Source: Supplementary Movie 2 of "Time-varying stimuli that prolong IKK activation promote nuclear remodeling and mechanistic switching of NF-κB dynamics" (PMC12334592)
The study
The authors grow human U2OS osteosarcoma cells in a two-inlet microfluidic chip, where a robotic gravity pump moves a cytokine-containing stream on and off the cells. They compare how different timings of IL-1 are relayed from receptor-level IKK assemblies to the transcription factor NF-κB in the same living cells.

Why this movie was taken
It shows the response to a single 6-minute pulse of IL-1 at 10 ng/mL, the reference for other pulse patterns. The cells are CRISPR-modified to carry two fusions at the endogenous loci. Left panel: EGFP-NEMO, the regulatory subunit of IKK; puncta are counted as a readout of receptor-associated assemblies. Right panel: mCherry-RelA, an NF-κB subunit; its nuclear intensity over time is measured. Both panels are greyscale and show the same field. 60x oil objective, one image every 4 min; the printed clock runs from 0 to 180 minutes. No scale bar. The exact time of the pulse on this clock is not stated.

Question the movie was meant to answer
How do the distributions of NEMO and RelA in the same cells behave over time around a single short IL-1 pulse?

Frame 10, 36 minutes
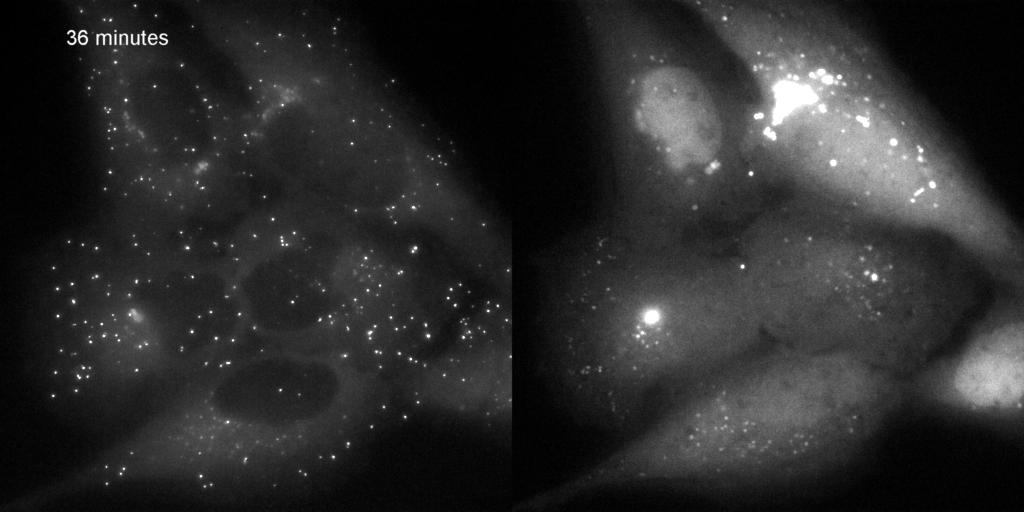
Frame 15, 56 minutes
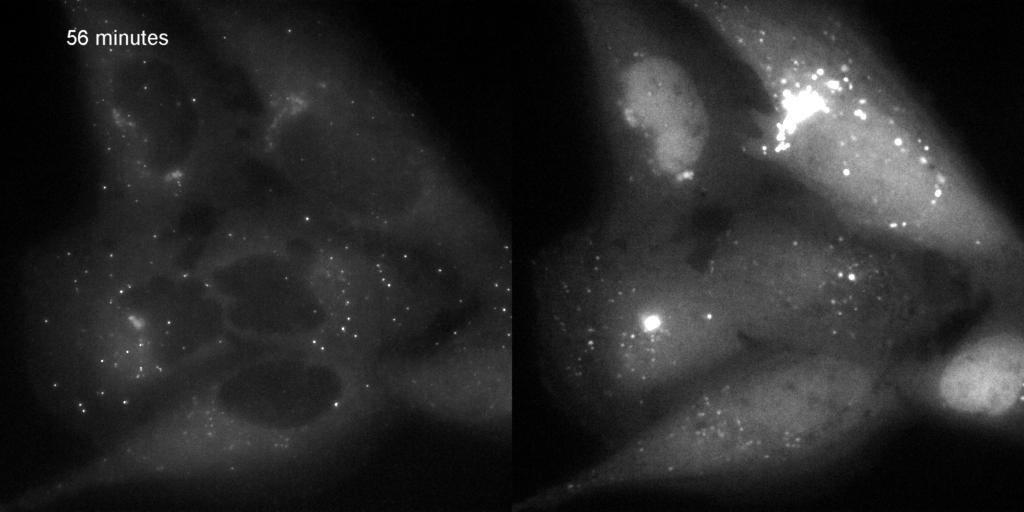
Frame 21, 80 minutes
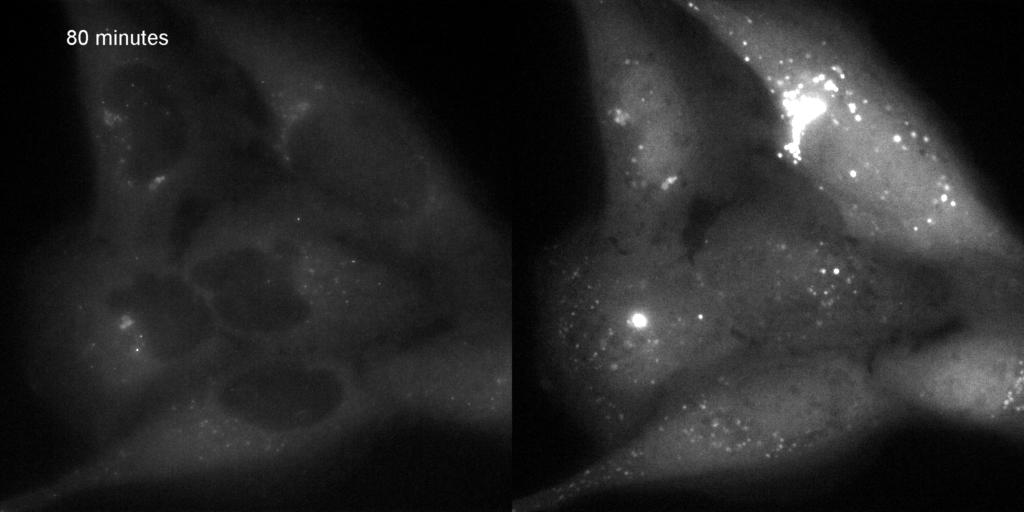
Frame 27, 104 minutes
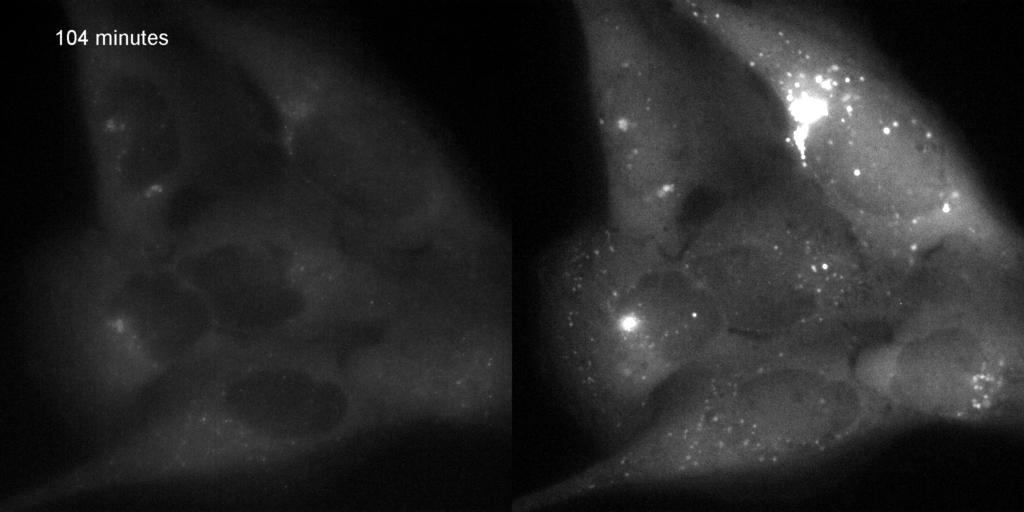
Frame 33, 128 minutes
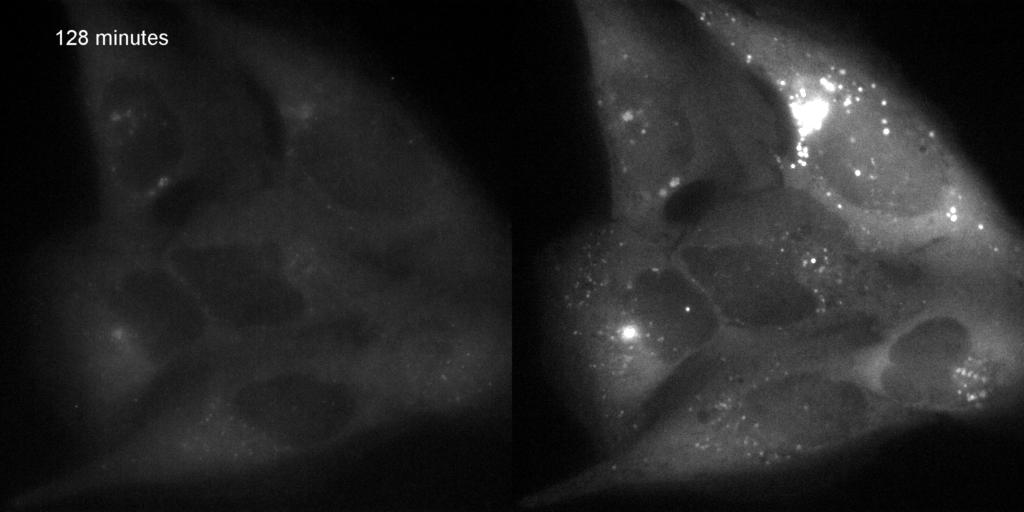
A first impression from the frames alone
Two cells that lose NEMO puncta early clear nuclear RelA at opposite extremes. Frames: both upper cells keep only a faint scatter of dispersed NEMO puncta by about 56 minutes, earlier than the left and right-centre cells. By the notes' measurements, the upper-left nucleus loses half its accumulated RelA by about 76 minutes, the first to do so, and the upper-right by about 120, the last. Loss of visible assemblies therefore does not time RelA exit. The upper-right cell also has the brightest RelA. Known: RelA is held outside the nucleus by stoichiometric IκB binding. Inference: a RelA-rich cell may need more newly made IκBα, so RelA abundance could set the length of the nuclear phase independently of IKK assembly lifetime. With one such cell, overlying cytoplasm and thickness are strong confounders.

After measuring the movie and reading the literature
Brightest cell is not reliably last to recover
After one short IL-1 pulse, one of six cells tends to clear nuclear RelA early, but whether the brightest of the six is the last depends on how its overlying cytoplasm is corrected, and the movie cannot show that more RelA causes slower clearance.

The test this claim most needs, nuclear RelA free of overlying cytoplasm, cannot be made on this widefield movie. The approximate version I ran did not settle the order of the cells. A regression over many cells, an IkBa reporter and RelA titration are also unavailable.

The claim rests on one cell at each extreme among six, in one movie. After a six-minute IL-1 pulse, the upper-left nucleus tends to clear RelA first: its median half-clearance is lowest in 6 of 7 definitions, at 72-80 minutes, with a tie in the seventh. Its margin over the right-edge cell is clear in only 3 of 7. After cytoplasm subtraction it is sole earliest in 7 of 10 settings. Its signal also ends below its start, so thinning or movement adds to its apparent speed.

The upper-right nucleus is not reliably last. It is sole last in 0 of 7 definitions, crossing half at 92-96 minutes in raw data beside the left and right-centre cells. Against this, subtracting cytoplasm with a pre-pulse baseline makes it sole last in 3 of 5 settings; with an end baseline, 0 of 5. The nuclear region contains nearly as much NEMO as its cytoplasm (0.96), but the upper-left and right-edge cells show similar mixing against a wider ring. Contamination is seen; that it causes the slow tail is untested.

Both upper cells do reach 10% of peak puncta two to five frames before the left and right-centre cells, but the right-edge cell matches upper-left, and at half level upper-left is not early.

RelA abundance as a timer is unsupported but not excluded. Starting RelA does not rank with clearance (rho -0.29 to 0.21, n=6), and the cell with the highest nuclear peak clears second. In Movie 3 the dimmer of two cells keeps more RelA at 140 and 180 minutes, opposite to the idea, yet less at 100 minutes, and the brighter cell is saturated at 28-84 minutes. Movie 1 is saturated.

The source paper already plots the spread for this pulse (Figs 1 and 2; Supplementary Figs 1 and 4) and an imperfect correlation of puncta lifetime with exit (0.79, Fig. 3). Fold-change normalisation removes absolute RelA, and I found no regression on it. PMC10203502 finds p65 level only weakly related to translocation amplitude.

I conclude that this is ordinary variation among six cells with unreliable extremes. What remains open is a RelA-abundance effect, which this movie cannot test.

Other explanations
1. RelA abundance lengthens the nuclear phase (about 8% as a cause here). For: UR is brightest at start and is sole last in 3 of 5 corrected pre-baseline settings. Against: starting RelA does not rank with half-clearance (rho -0.29 to 0.21, n=6, uncorrected times); R has the highest nuclear peak and clears second; Movie 3's dim cell (cytoplasm 78-86) keeps 0.53 and 0.40 of its gain at 140 and 180 min against at most 0.30 and 0.13 in the bright cell (133-156; upper bounds per its clipped peak). But at 100 min the bright cell has 0.63 against 0.52. n=6 plus n=2 excludes nothing small. Needed tests not runnable here: regression over many cells, IkBa reporter, RelA titration.
2. Assembly persistence sets the phase, as in the paper (about 40% as a contributor). For: puncta 10% time against half-clearance rho 0.28-0.62, all non-significant (0.63-0.79 without UR, p 0.11-0.25); Movie 3 top keeps a late puncta floor (39 against 15 at the last frame, vesicles partly masked; 28 against 9 at a stricter threshold). Against: puncta half time gives rho -0.25 to 0.18; UR loses puncta first yet is not early except with end baselines; in Movie 3 the top cell reaches half its peak puncta earlier (44 against 60-64 min).
3. Thickness, movement or focus (about 55% as a major contributor). For: UL ends below start, NEMO exclusion is poor in UR, UL and R. Against: UL nuclear contrast visibly fades by ~92 min, and correction does not remove UR lateness with a pre-pulse baseline.
4. Bleaching alone (about 5%): shifts all cells later, cannot make UL early.

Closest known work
Nearest: PMC12334592 (source, opened). Same cells, pulse and reporters; shows spread and imperfect puncta-RelA coupling. Left as new: only an untested RelA-abundance effect on exit time.
PMC10203502 (opened, passages): p65 and IkBa overexpression in SK-N-AS; translocation amplitude only weakly related to p65 level; period robust to either alone, lengthened when both are raised (citing earlier work). Same stoichiometry idea; differs in TNF, oscillations, no puncta.
PMC2747007 (opened, passages): knock-in GFP-p65 fibroblasts, IkBa-independent p65 export. Differs in stimulus, no puncta.
PMC4935804, PMC4608393, PMC11524587: abstracts only, not opened; single-cell NF-kB heterogeneity.

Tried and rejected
Fixed-offset cytoplasm N/C: patches left UL (86 to 11) and hit bright material in UR. NEMO-scaled ring subtraction: run, but order depends on baseline; the R cell ring starts off its cytoplasm (22 at frame 1), and ring NEMO ratios above 1 show the ring is thinner than the nuclear region, so full subtraction is excessive. Zero-baseline half time: two nuclei never cross. Unmasked spot counts: static vesicles dominate late values. Movie 1: saturated, and one ROI partly off the lobed nucleus early. All correlations have n=6 and are descriptive. My first report called the finding not real and Movie 3 conservative throughout; a check and the 100-min value in a check made both too strong.

